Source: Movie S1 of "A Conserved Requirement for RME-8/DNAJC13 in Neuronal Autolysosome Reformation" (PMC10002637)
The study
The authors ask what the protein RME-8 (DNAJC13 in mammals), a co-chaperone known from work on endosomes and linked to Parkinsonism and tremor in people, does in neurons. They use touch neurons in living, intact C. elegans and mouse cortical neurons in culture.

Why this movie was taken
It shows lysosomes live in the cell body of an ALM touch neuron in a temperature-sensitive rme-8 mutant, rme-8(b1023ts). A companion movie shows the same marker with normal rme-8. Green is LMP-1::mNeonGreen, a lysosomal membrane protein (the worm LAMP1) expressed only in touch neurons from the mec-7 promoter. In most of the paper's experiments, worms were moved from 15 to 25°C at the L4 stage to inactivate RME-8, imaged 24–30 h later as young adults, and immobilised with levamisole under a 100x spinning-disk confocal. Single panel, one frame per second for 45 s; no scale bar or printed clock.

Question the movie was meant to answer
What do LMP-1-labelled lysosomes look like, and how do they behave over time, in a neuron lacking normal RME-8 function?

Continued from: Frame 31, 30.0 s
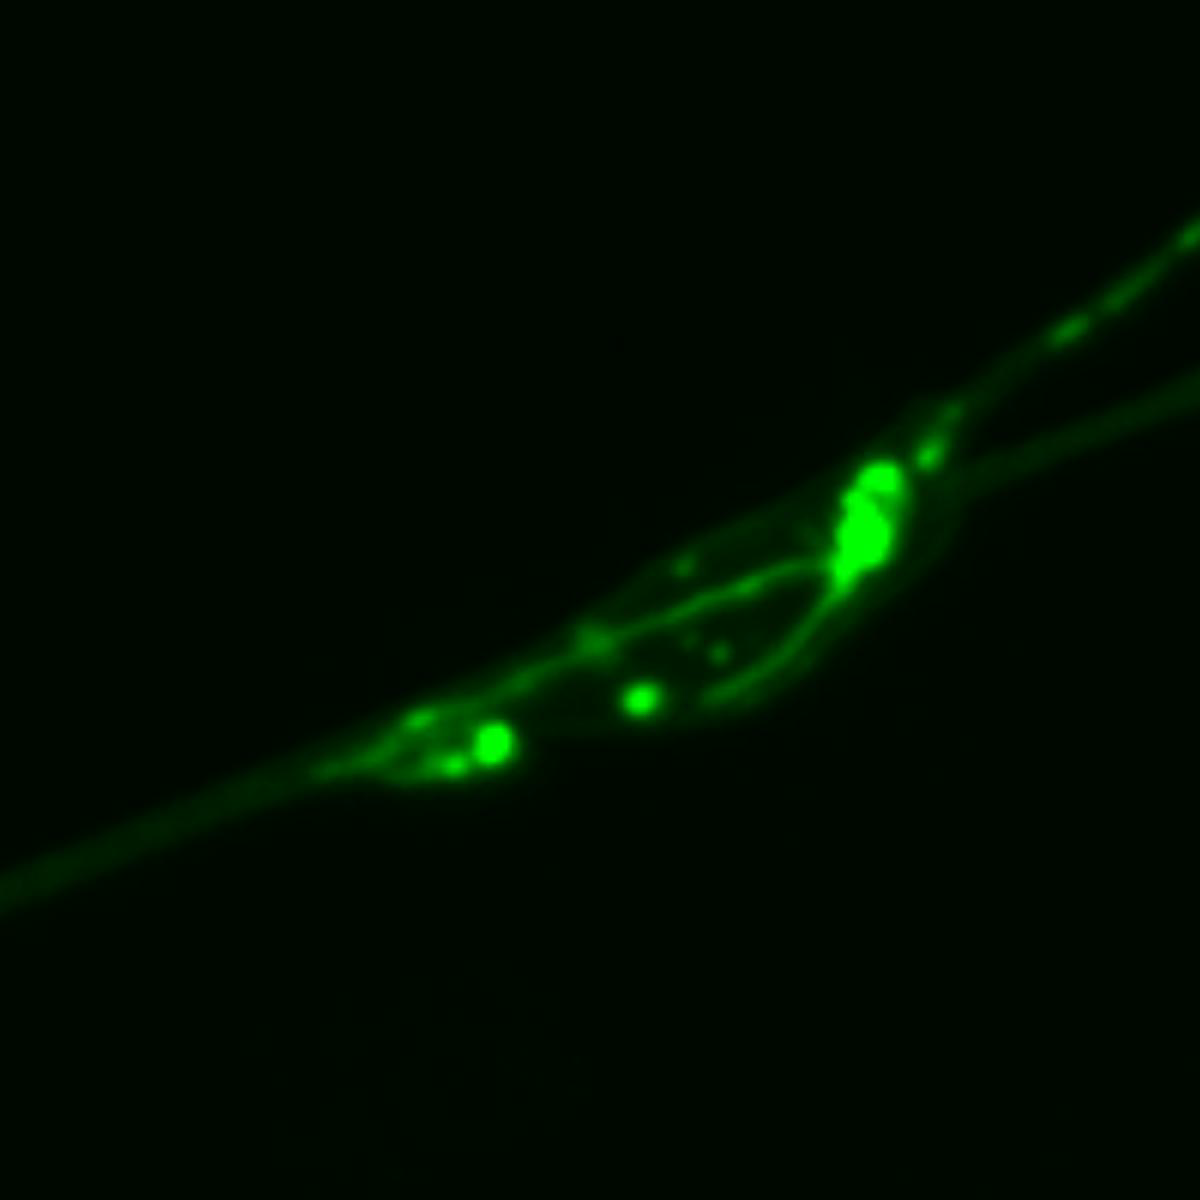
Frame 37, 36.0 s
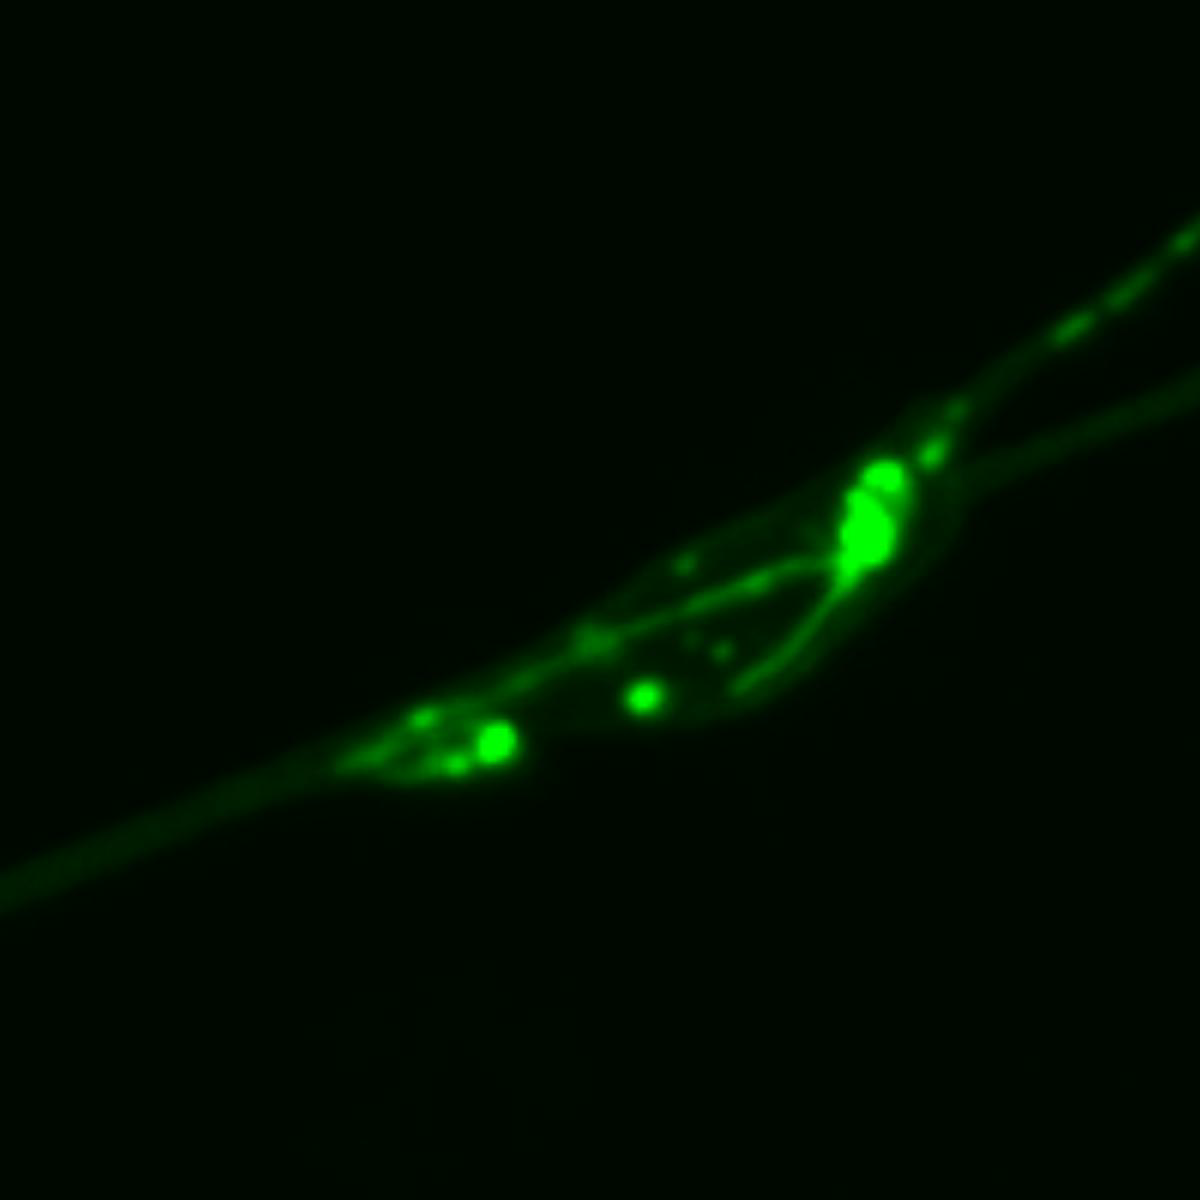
The curved tubule gives up the length it had just regained, so its recovery at 30 s did not last. Its tip pulls in quickly by 31 s, then creeps slowly toward the lysosomal mass until 36 s. The tubule ends straighter and farther from the bulb, which shifts only with the cell. Probably a motor or a microtubule attachment let go, allowing membrane tension to draw the tubule in, although the dim tip could also be leaving focus. Its base remains rooted in the mass and no fragment appears, so this looks like retraction, not scission.

The faint lysosomal streak at the far end of the soma also draws back from the process, mostly by about 34 s. In the other process the carriers take one more short step outward by 31 s and then stop, so their second run was brief too. The soma-crossing tubule dims again in its middle at 31–32 s, brightens at 33 s and dims once more to 36 s, the faint spot lying nearer the mass than before. It stays faintly connected, so this looks like an unstable thin neck rather than a lasting cut.

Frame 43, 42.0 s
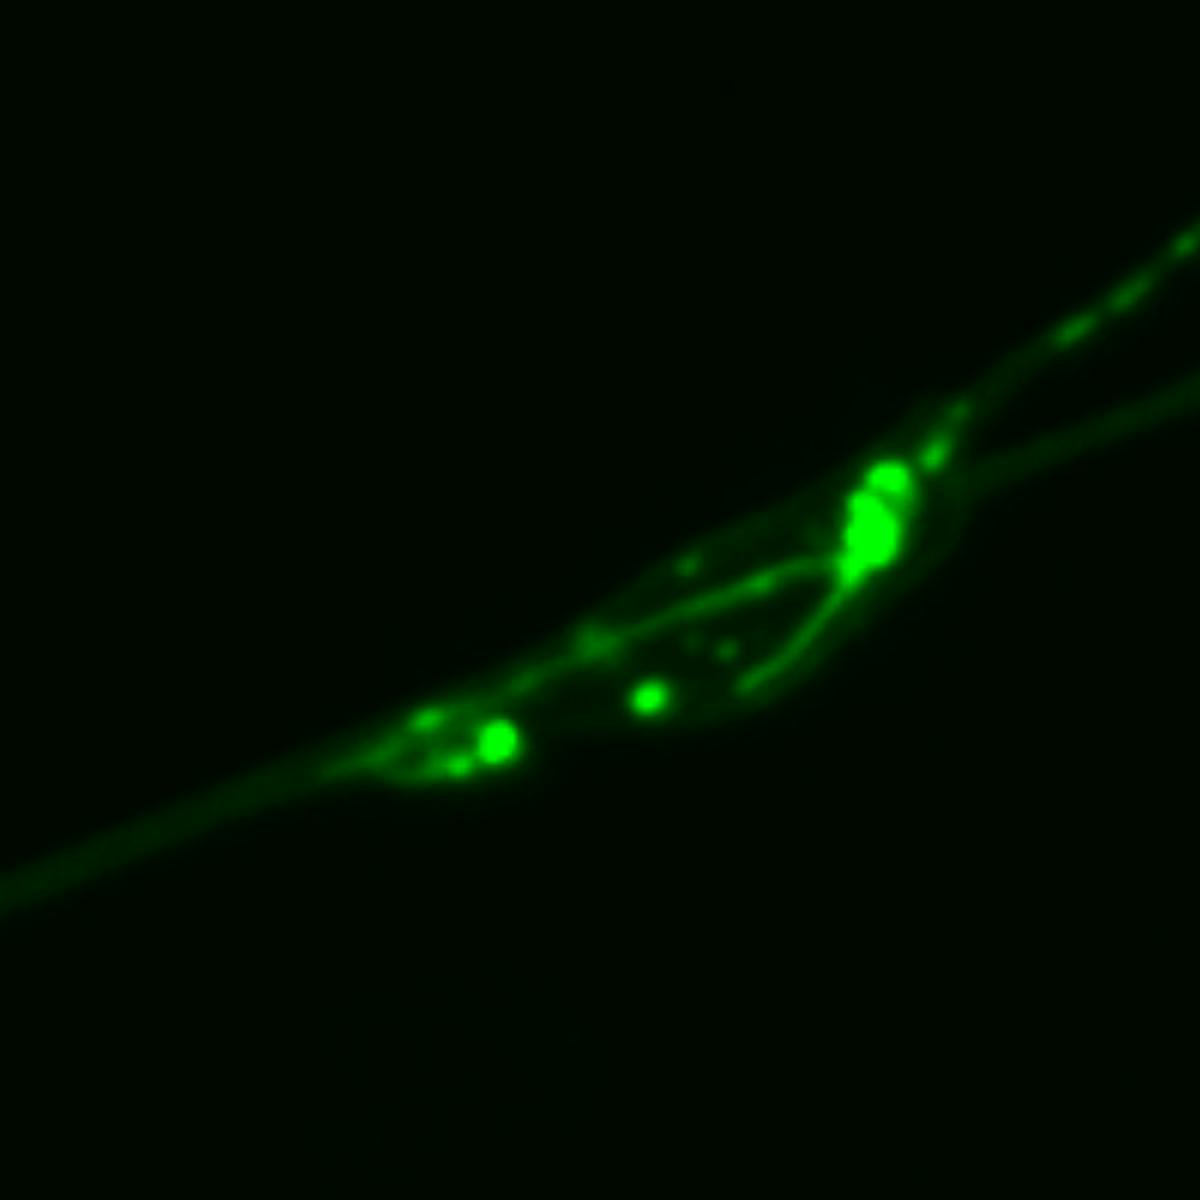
The curved tubule has settled at its shortened length. Its tip creeps at most slightly farther toward the lysosomal mass, beyond the small drift of the whole cell, and it no longer bows outward as it did at 30 s. Pull and membrane tension are probably near balance, or the tubule is resting on a stable anchor. Its base is still rooted in the mass, so even a tubule that lost its distal contact has not been cut free.

The clearest change is at the far end of the soma, where the lysosomal streak re-enters the process, mainly from about 39 s, growing longer and fainter as signal at the process base thins. This reverses the withdrawal seen by 36 s and probably reflects renewed motor pulling on a tubule, although a tilt through focus could contribute.

The soma-crossing tubule and its swellings hold, and the carriers in the other process remain paused. Over 42 s, tubules mostly stretch and retract, with only one possible scission, but without the control this cannot be called a scission defect.

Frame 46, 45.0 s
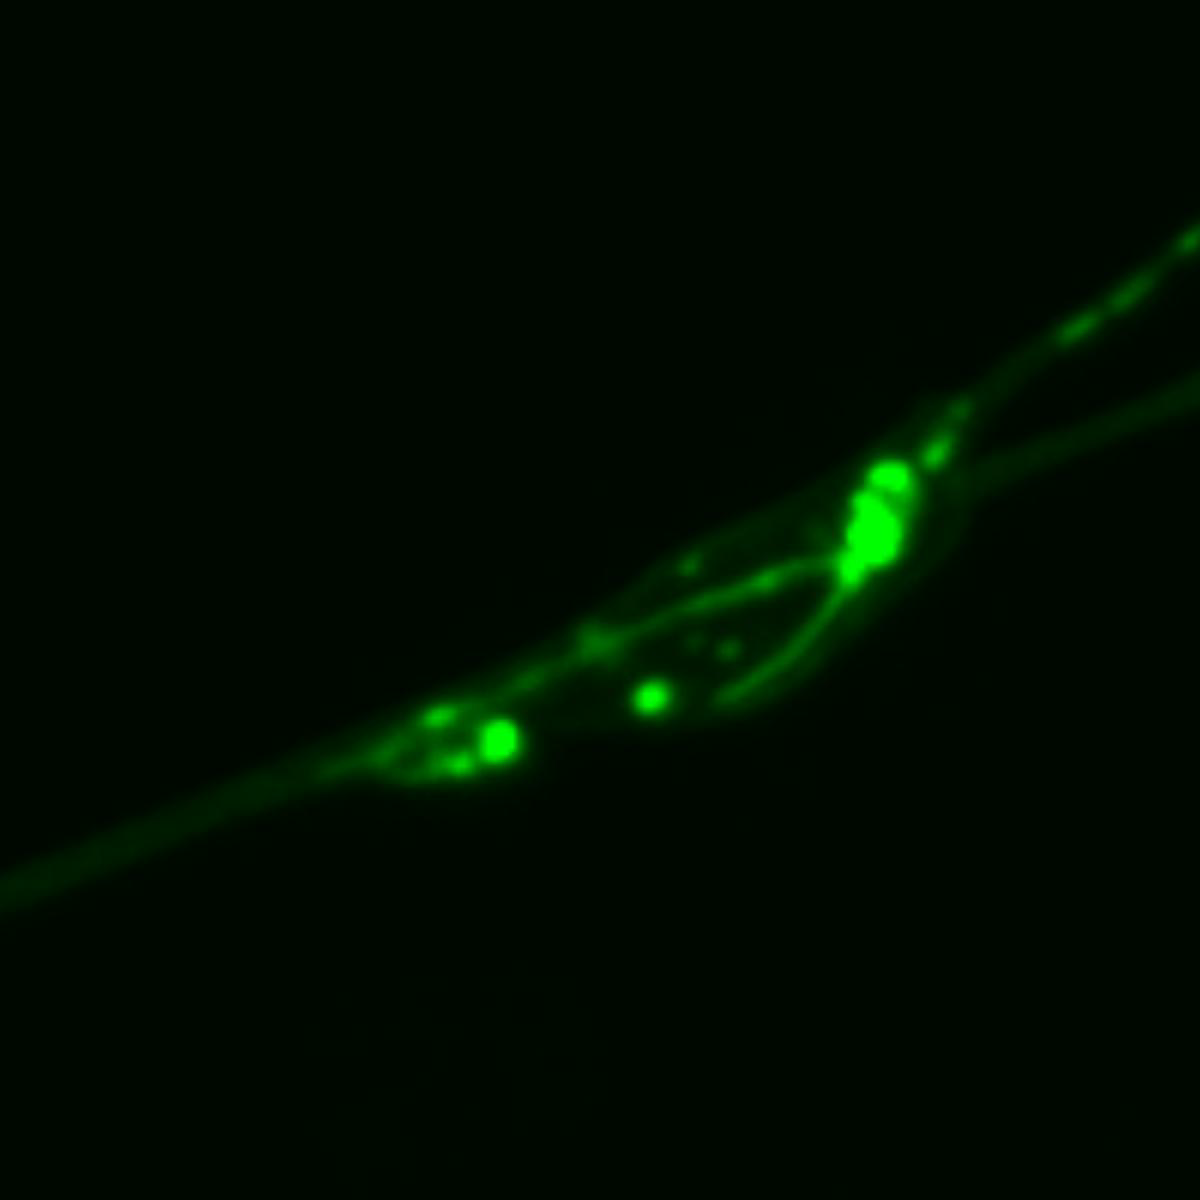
The curved tubule is growing again, so my reading at 42 s that it had settled was premature. Its tip advances in each frame from 42 to 45 s along the cell margin toward the bulb, which moves only with the cell, but the two remain separate. The tubule dims slightly as it lengthens, as expected if existing membrane is being stretched thinner. A motor or growing microtubule probably pulls it, although focus could contribute. Its base still joins the lysosomal mass.

At the far end of the soma, a small elongated lysosome slides toward the cell centre, mostly by 44 s, while the faint streak stays in the process. Neighbouring membranes therefore move independently. The soma-crossing tubule persists, and the carriers beyond the mass remain paused.

Over 45 s, this mutant neuron keeps long, rooted tubules that repeatedly extend and retract, with one possible scission between 6 and 7 s. Impaired scission would fit, but so would excess outgrowth; separating them requires the control and longer recordings.

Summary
Lysosomes digest cargo and, in other cells, regenerate by extending membrane tubules that are cut into new lysosomes. In this rme-8 mutant touch neuron, LMP-1 membrane is concentrated in a lobed mass at one end of the soma, with two long tubules that appear to arise from it. The curved tubule stayed joined to a round bulb for the first six seconds, let go between 6 and 7 s and snapped back, still rooted in the mass. It then switched repeatedly between longer and shorter states: out at 11–13 s, in at 14–18 s, out at 22–26 s, in at 27–29 s, out at 30 s, in from 31 to 42 s, and growing again to 45 s. The soma-crossing tubule persisted; its dim middle stretch brightened at 25–28 s and dimmed again, without a lasting break. A short tubule shot from the mass into the base of the second process at 7–9 s, shortened, regrew and vanished at 17–18 s without a visible fragment. Carriers in the first process moved away from the soma around 8–10 s and 27–31 s, pausing between runs. The streak at the opposite end withdrew and re-entered its process from about 39 s. Motors and microtubules probably pull these membranes against tension.

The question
Partly answered. This neuron's LMP-1 lysosomes form a large, anchored cluster, long thin tubules with swellings, and scattered smaller vesicles (clear at 0 s and 45 s). The tubules are long-lived but mobile: the curved one repeatedly shortens and lengthens while its base holds. One possible scission occurs between 6 and 7 s; no other tubule visibly sheds a fragment. In the companion movie with normal rme-8, the neuron also has large lysosomal clusters, but I see no long tubule crossing its soma, only short, transient protrusions such as one near 39 s. Long, persistent tubules, rather than clustering, are therefore what sets the mutant cell apart. This fits slow or failed scission, but also excess outgrowth. One cell of each genotype and a single focal plane cannot show that RME-8 loss causes the difference or separate these explanations.

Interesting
1. The bulb stayed in place after the curved tubule let go, and the tubule never visibly rejoined it. It could be a newly cut lysosome or a neighbour briefly touched. I am confident of the separation, because the bulb stayed sharp throughout, but not of its mechanism. Bleaching the bulb in neurons where a tubule still joins one would test membrane continuity; labelling dynamin would test scission.

2. The curved tubule's reversals, often complete within a second or two, suggest bouts of motor pulling or microtubule growth opposing membrane tension. Confidence is moderate, because its dim tip may change focus. Fast volumetric imaging with labelled microtubules, plus acute kinesin or dynein inhibition, could test this.

3. Two processes leave near the mass, yet discrete carriers travel in only one; the other received a tubule from the mass for about ten seconds and kept none of it. That entry suggests the second process belongs to this cell, although overlap with a neighbouring fibre is not excluded. Nearly all wild-type ALM neurons have a single anterior process (PMC8017444), and extra sprouts from the soma appear with age (PMC13028374), but the companion cell with normal rme-8 is forked too, so the fork cannot be credited to the mutation. Carriers may enter the two processes selectively; confidence is low. Axonal and microtubule-polarity markers could test this.

